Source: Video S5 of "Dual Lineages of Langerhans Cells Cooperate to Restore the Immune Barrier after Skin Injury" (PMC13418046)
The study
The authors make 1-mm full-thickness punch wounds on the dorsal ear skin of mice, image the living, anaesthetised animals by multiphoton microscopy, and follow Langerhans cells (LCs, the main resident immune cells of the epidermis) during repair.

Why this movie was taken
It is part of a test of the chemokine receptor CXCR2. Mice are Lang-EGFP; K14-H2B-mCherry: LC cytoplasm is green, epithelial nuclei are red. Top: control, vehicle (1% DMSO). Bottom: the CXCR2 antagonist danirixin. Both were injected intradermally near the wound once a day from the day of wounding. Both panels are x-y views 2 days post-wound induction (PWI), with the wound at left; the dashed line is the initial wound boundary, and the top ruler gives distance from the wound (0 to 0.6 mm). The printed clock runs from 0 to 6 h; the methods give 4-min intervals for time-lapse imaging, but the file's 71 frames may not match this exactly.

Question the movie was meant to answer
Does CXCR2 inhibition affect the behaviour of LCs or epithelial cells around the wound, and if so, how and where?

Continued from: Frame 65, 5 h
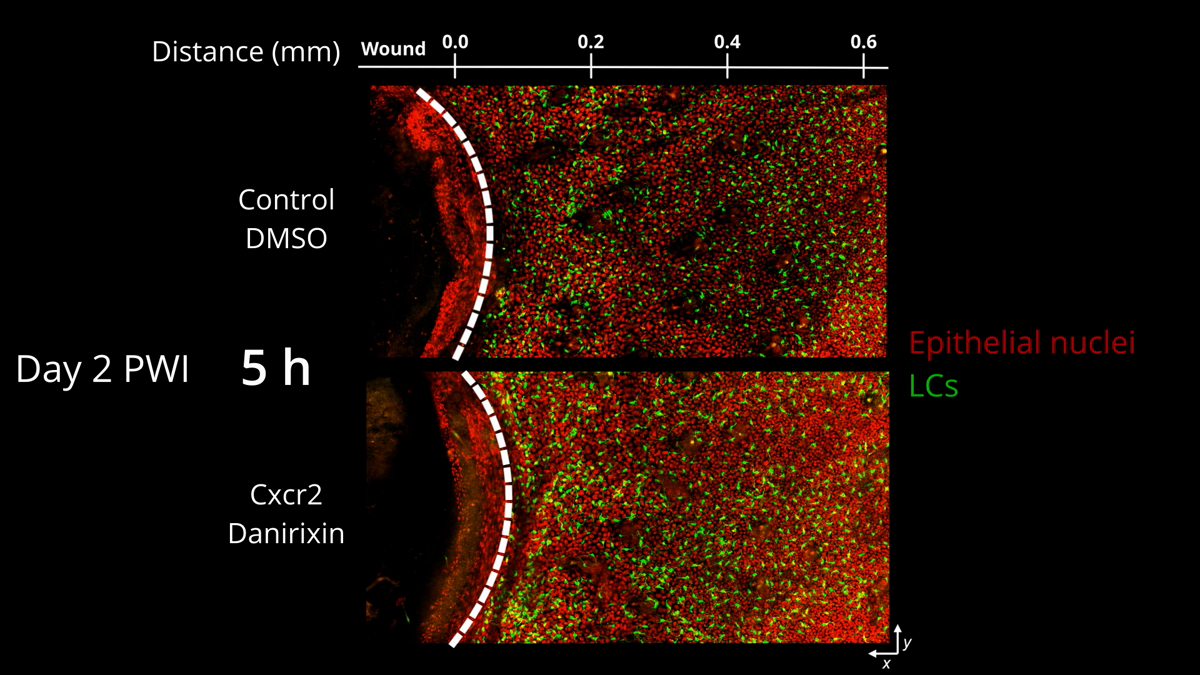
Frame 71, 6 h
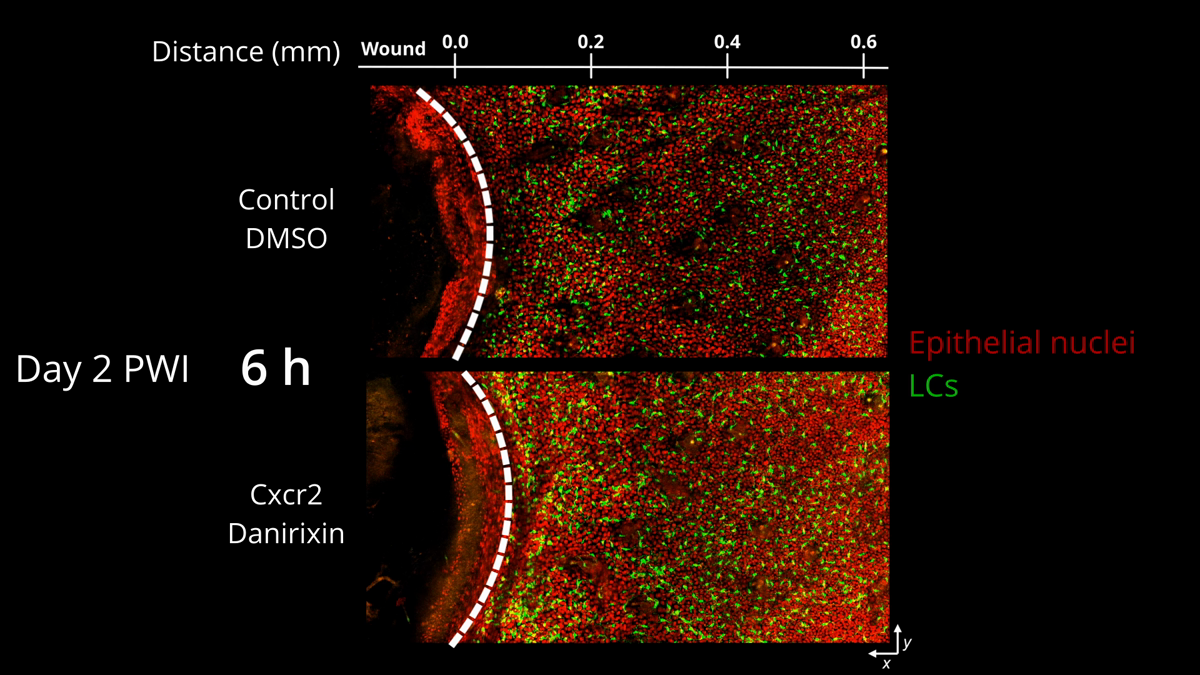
Keratinocytes in the control finish the 6 h still migrating, with nuclei 0.1 to 0.3 mm from the wound adding about 2 µm in the last half hour against roughly 0.3 µm in the danirixin-treated skin. Their totals are now about 17 and 9 µm, nearly two cell diameters against one. The outer sheet beyond 0.5 mm has moved a micrometre or less in both. Neither tongue visibly gains reach or LCs.

Control LCs near the wound have covered about 10 µm and treated LCs about 3 to 4 µm, all less than the keratinocytes beside them. LCs in both conditions therefore behave as cells drawn along loosely by the sheet, not as crawlers racing to the wound, and CXCR2 blockade has not separated the two populations.

LCs remain crowded along the crease near the treated margin, where the tissue has hardly moved, while keratinocytes 0.1 to 0.3 mm away have pressed toward it.

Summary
Around both wounds, keratinocytes migrate toward the gap as a sheet for the whole 6 h, while LCs drift the same way more slowly. Motion is greatest within 0.3 mm and fades by 0.5 mm. Between 0.1 and 0.3 mm, nuclei move about 17 µm in the control and 9 µm with danirixin; LCs there move about 10 and 3 to 4 µm. Hair follicles barely move, so wound contraction cannot explain this: the sheet slides over the dermis and around them.

The control sheet keeps about 3 µm per hour. The treated one matches it for 2 h, then slows to about 1 µm per hour. Within 0.1 mm of the ruler's zero, treated tissue hardly moves.

Neither tongue visibly lengthens or gains LCs, so arriving epithelium probably piles up or passes beneath, out of view. LC density stays nearly constant, crowded at the treated margin throughout. Brightness swings in treated skin affect both reporters together and do not report cell behaviour.

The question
In this pair, yes for speed and place: danirixin-treated keratinocytes cover about half the control distance, mainly because they slow after 2 h and hardly move at the margin. LCs slow too and trail the sheet in both. Since both populations lose speed together, the drug need not act on LCs.

The movie cannot assign this to CXCR2. In the study's other day-2 recordings, untreated sheets moved only about 4 to 8 µm in 6 h between 0 and 0.2 mm from the wound, so the treated value lies within the range of controls. The movie also cannot separate keratinocyte CXCR2, which epithelial cells are reported to carry (PMC9953560), from neutrophils. In a keratinocyte line, blocking CXCR2 partly restored closure slowed by excess chemokine (PMC6938525), so slowing is not a given.

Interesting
1. LCs travel only about 40 to 60% as far as neighbouring keratinocytes (high confidence; other day-2 recordings show a lag too). They may grip the sheet weakly, or sit above a migrating basal layer, as suprabasal cells stay put in scratch wounds (PMC7723264). Depth-resolved tracks of LCs, basal and suprabasal nuclei would separate these.

2. LCs crowd where treated flow stops: they cover about 20% of the first 0.1 mm behind the boundary, against about 10% in the control (high confidence in the difference, low in a drug cause). A sheet that slows at the margin could gather LCs brought from behind. Imaging from day 0 with photolabelled LCs, in several animals, would test it.

3. LCs are nearly absent from these tongues, yet another untreated day-2 wound in this study has many LCs within its new epithelium. The tongue here may be at another depth or stage. Full-depth stacks through closure would show when LCs enter, and whether danirixin delays it.

